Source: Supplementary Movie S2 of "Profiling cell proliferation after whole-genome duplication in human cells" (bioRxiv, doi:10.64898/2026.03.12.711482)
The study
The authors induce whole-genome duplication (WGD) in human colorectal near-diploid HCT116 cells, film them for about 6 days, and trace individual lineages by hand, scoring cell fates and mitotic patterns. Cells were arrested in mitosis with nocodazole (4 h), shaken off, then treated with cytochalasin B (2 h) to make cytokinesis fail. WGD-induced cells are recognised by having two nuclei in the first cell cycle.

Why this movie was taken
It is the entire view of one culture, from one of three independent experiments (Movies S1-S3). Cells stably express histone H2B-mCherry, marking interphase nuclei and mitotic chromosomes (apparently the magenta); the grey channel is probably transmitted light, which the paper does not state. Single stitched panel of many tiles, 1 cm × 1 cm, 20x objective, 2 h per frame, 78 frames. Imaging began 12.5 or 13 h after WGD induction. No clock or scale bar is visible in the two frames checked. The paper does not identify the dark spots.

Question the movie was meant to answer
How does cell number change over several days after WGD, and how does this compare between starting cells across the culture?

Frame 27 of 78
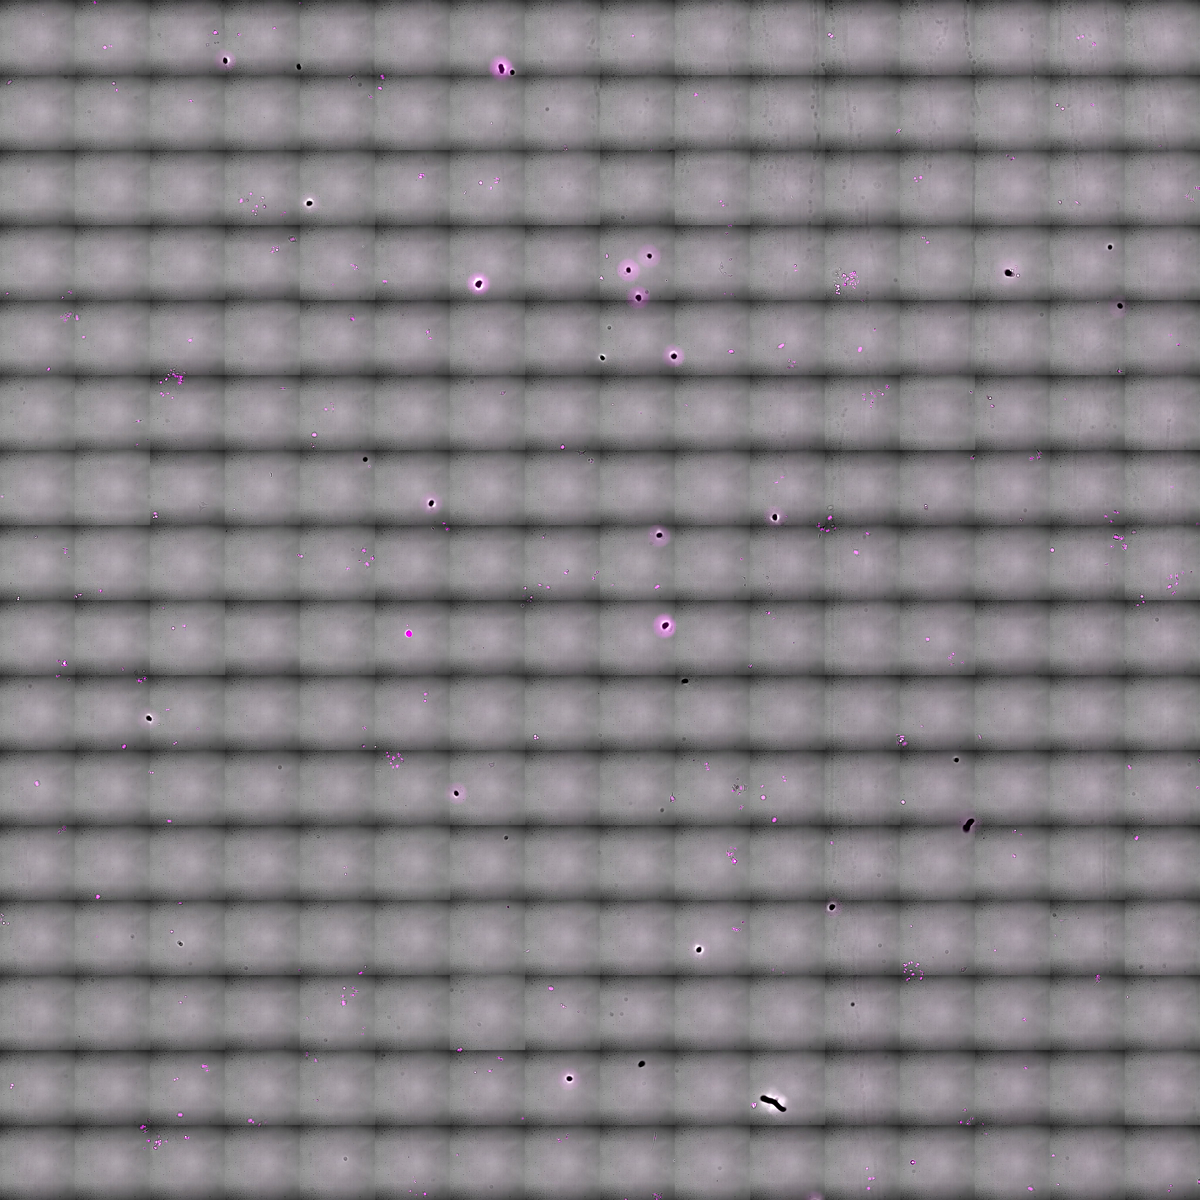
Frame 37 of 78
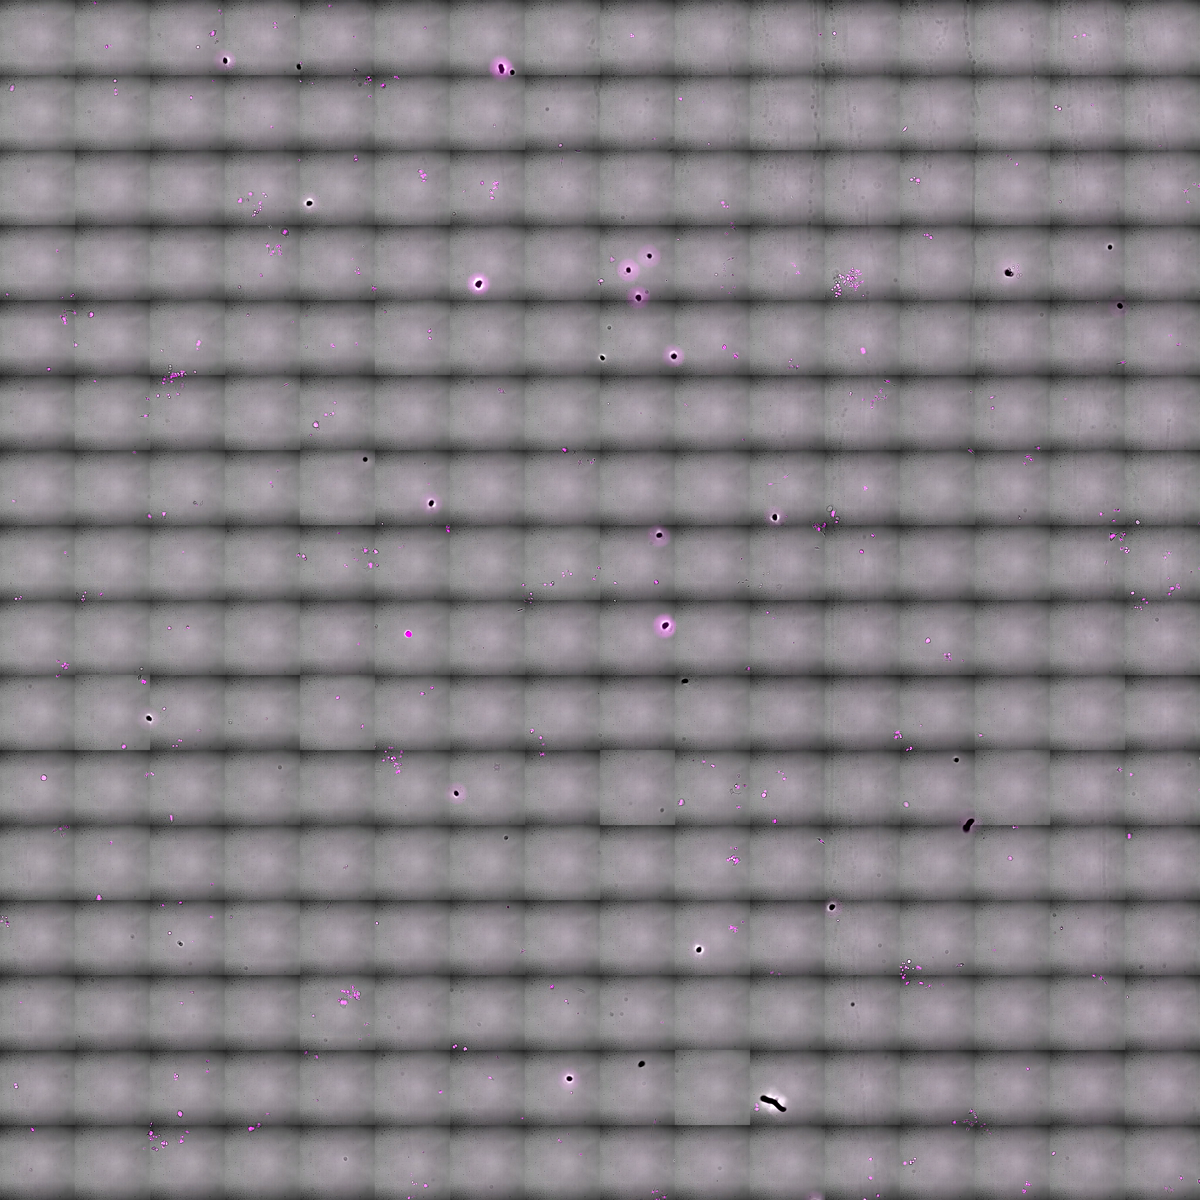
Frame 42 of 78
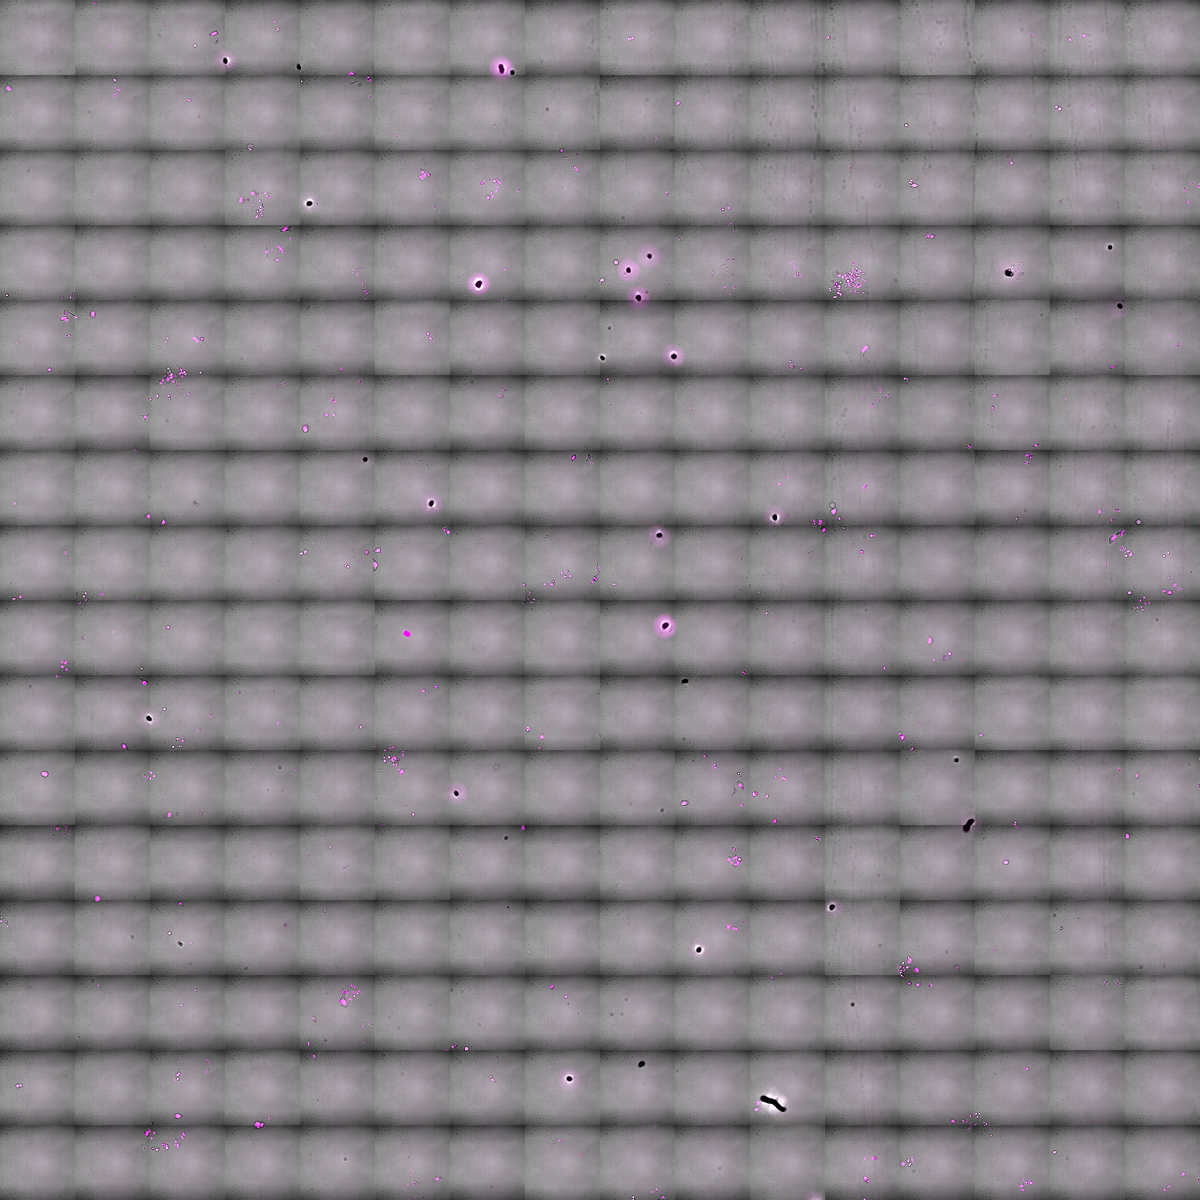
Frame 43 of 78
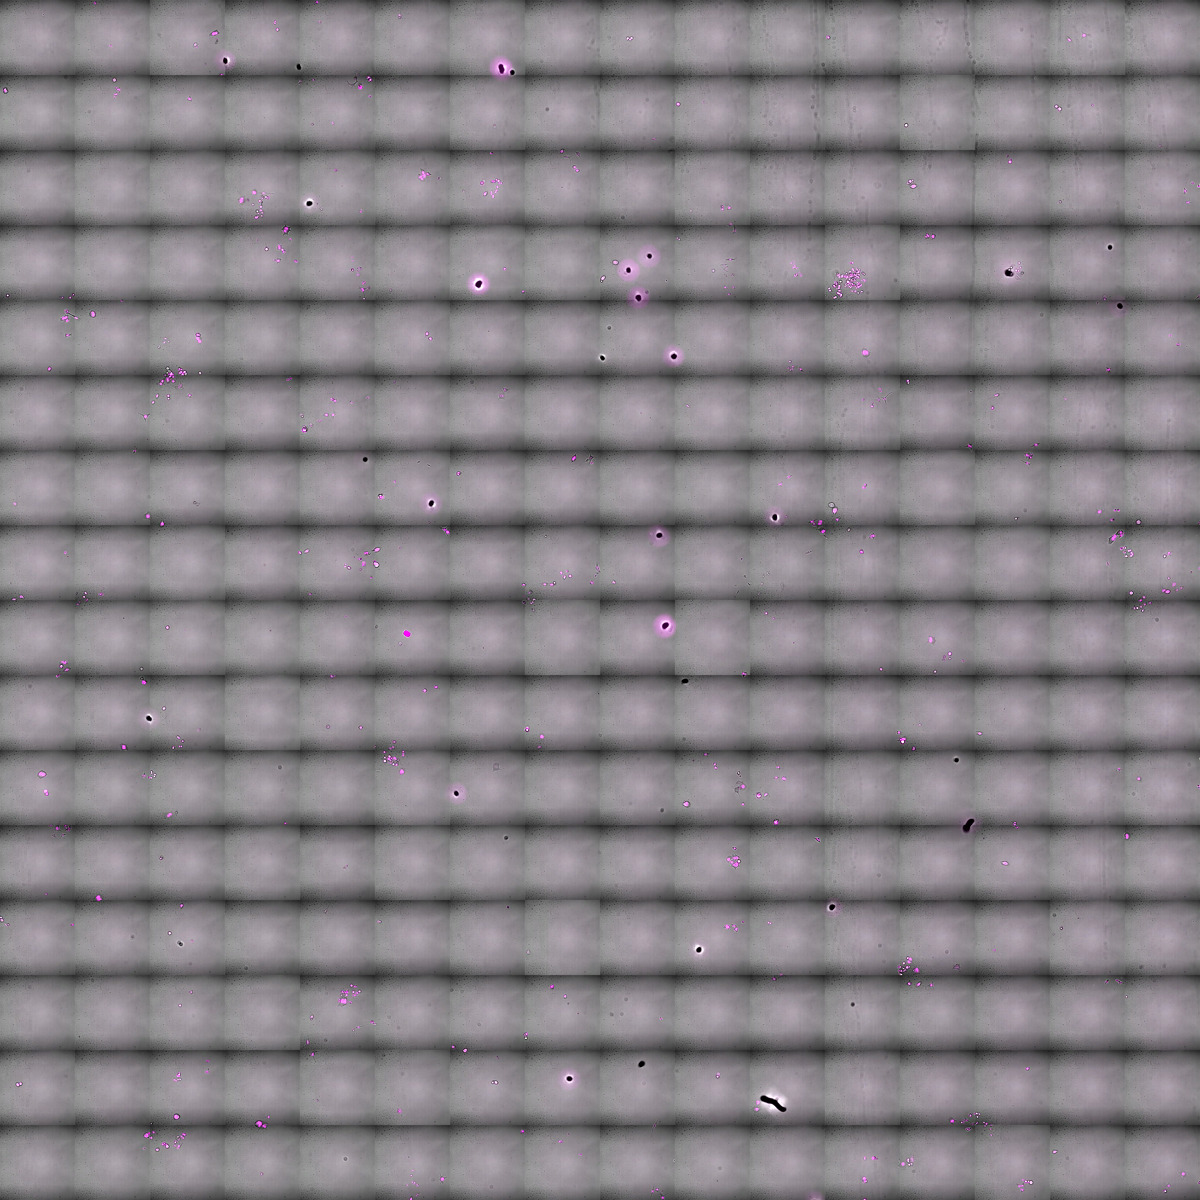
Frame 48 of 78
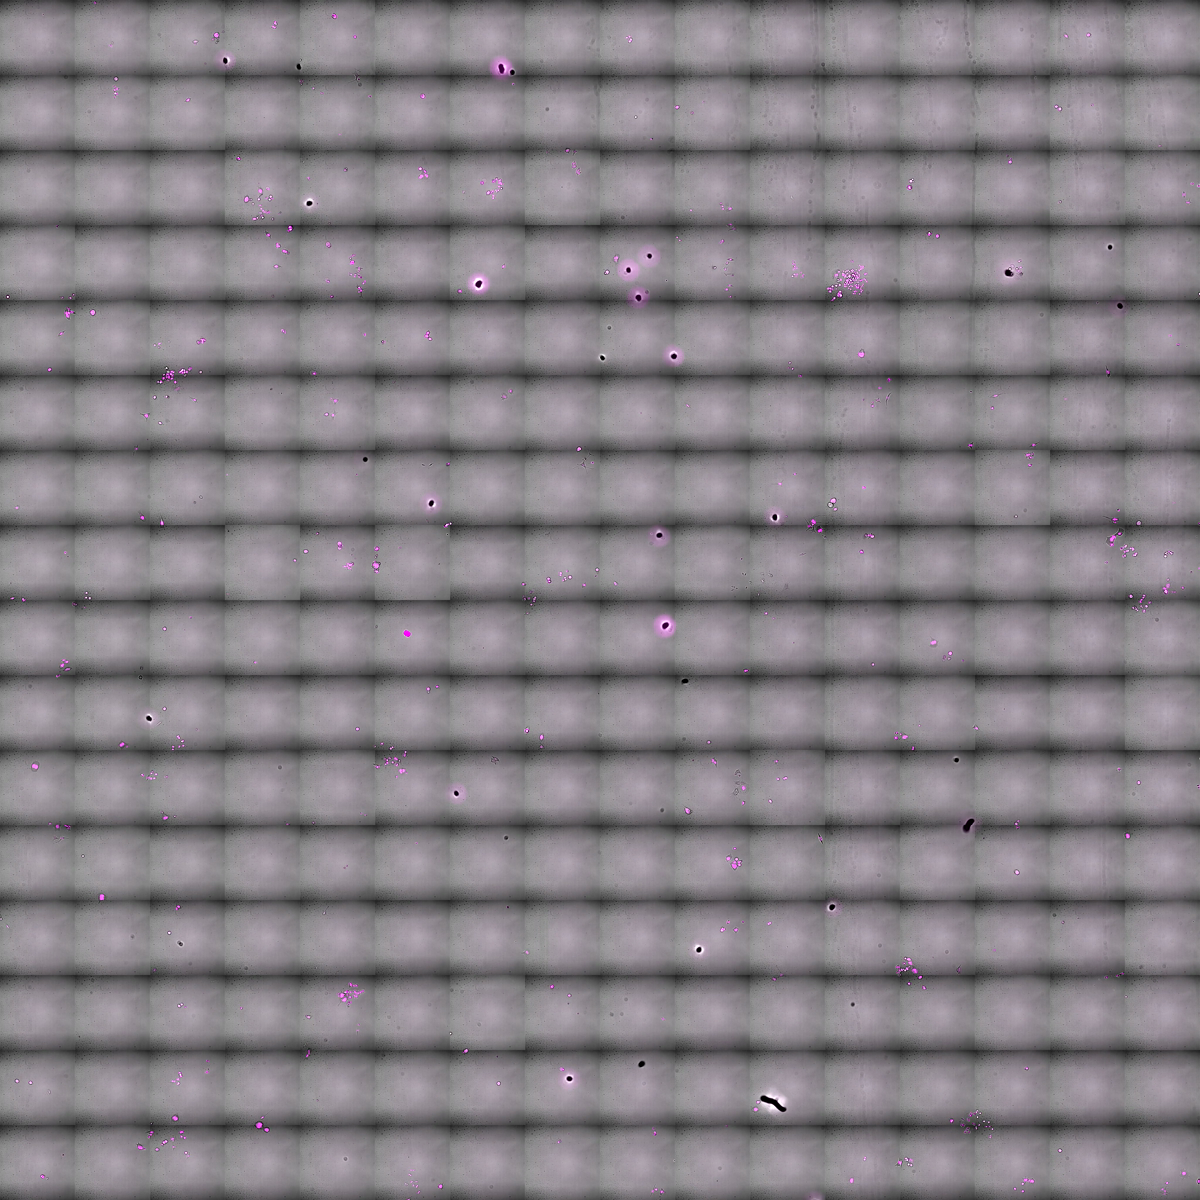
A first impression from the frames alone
Two fast colonies begin together as late-settled pairs, suggesting one detached source. Seen: two pairs of small nuclei appear close together within about 4 h (frames 23-25) where no founder stood. They stay, reach about four nuclei each by frame 37, and double in area about every 20 h to the end with no obvious stall. Inference: four small cells landing together suggest a common origin, such as one loosely attached cell that divided twice, divided four ways, or shed a small clump from a growing family. If so, detachment and reseeding is a route by which a few lineages come to dominate, and site-based family size would credit the wrong founder. An escaped near-diploid pair is an equally plausible source.

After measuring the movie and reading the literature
Two dividing sister cells probably seeded distant colonies
Two neighbouring colonies that appear from nowhere at frame 25 most likely came from two sister cells about 1 mm away that rounded up to divide, came loose, and settled as two pairs of daughters; this is one event, and the journey itself was not filmed.

What cannot be tested here comes first. The transit was not filmed, nothing labels donor and colonies as one clone, and an automated search for linked losses and arrivals was at chance in all three movies. What follows is one event.

The two colonies are real. At (151,771) and (173,743) neither channel shows a cell before frame 25; at frame 25 each holds one doublet. The first reader's timing needs tightening, because both arrive in the same 2-h interval. Each reaches about four nuclei by frame 37, and area then doubles every 19.8 and 22.9 h, with a slow start at B. That is ordinary growth for these cells (Fig. 2B).

A probable source is visible. About 1 mm to the lower left, a family that began as one object had an upper and a lower pair by frames 14-16. In frame 24 both upper sisters are round and refractile, as in mitosis. In frame 25 both are gone and two doublets sit on empty substrate. Two dividing cells should give two pairs of daughters, and they do. H2B signal is compatible, 1207 in the donors at frame 23 and 1237 in the arrivals at frame 27, but it was 667 on arrival and kept rising afterwards, so this is weak support. Among persistent objects in the field, only this pair and a large floating body left their places in that interval. The floating body's jump hints at disturbed medium, but in a different direction. I put the transfer at about 85%; a coincidence of a lost pair and unrelated arrivals is the main rival.

The branch that stayed ended as a few cells, some with giant nuclei, covering 76 px against 869 px in the two colonies. A tracer judging by site would score this family as failing and find two colonies with no founder. Whether the family is truly post-WGD is untested: giant relatives favour it, but the founder's nuclei cannot be resolved.

Late arrivals occur in both other movies, with one weaker candidate of the same kind in S3. No rate can be given, and nothing here shows that reseeding explains why a few lineages dominate.

I found no report of it in the preprint text, Figs 1-4, Supplementary Material S1, or the passages read of the published version. The mechanism is known: in other carcinoma lines floating cells arise at division and reattach (PMC8124513). This is a new case of a known kind, with a practical warning for site-based lineage scoring.

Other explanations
(1) Both founder pairs came from off-field or were already floating, and the donor loss is coincidence: about 0.12. For: late arrivals and losses are common; other objects lost in frames 20-23 could have floated for longer; the matching test is at chance. Against: same interval, same count, same mitotic stage.
(2) One cell divided four ways or twice in suspension: about 0.03. Against: two separate rounded cells are present at frame 24.
(3) Dim founders already there: rejected in both channels.
(4) Stitching, shift or transient display artefact: rejected; the pairs persist and grow for 53 frames.
(5) The donor family is an escaped near-diploid rather than post-WGD: about 0.4, independent of the detachment reading. For: small round nuclei and regular growth near 20 h. Against: stay-behind relatives become giant. The founder's nuclei are not resolvable and no ploidy test can be run on this movie.

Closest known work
Nearest: PMC8124513 (opened by keyword passages). Time-lapse of C33a and SW620 shows that most if not all floating cells are produced during or shortly after division while rounded, that one or both daughters may detach, and that floating cells can reattach and divide. Same: mitosis-linked detachment and viable reattachment, including in colon-derived SW620. What is left as new: one case in an HCT116 WGD-induction culture in which two sisters leave together, found two colonies about 1 mm away, and leave an aberrant branch behind.
PMC13267767 (opened by keyword passages): published source paper; same movies and asymmetric sub-lineages; no reseeding in the passages read.
PMC12609888 (not opened, abstract only): detached cancer cells and reattachment; no lineage tracing in the abstract.
Mitotic shake-off, which the paper itself uses, is established knowledge.

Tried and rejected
Measurements that did not help or went against the reading: (a) same-frame arrivals within 60 px, main 1 pair, shuffle p = 0.11; S1 2 pairs, p = 0.008; S3 none; the S1 pairs look like dim or debris-like objects rather than clean doublets. (b) Automated loss-arrival matching at chance in 3 of 3 movies; with its stricter settings it listed only the floating body at frame 25 and missed the donor pair, probably because siblings lie close to its search window, so this null is weak but stands. (c) Of four other doublet or clump arrivals checked over a wide area, besides the S3 candidate, no donor was evident. (d) The H2B match depends on the frames chosen. (e) B grew slowly at first. (f) The floating body's direction differs from the pair's.
Technical: the first segmentation returned nothing and was redone. Neighbouring colonies near (1125,545) and (1150,600) have founders from early frames, so they are not the reported pair. Peak counts undercount dense colonies, so area was used.

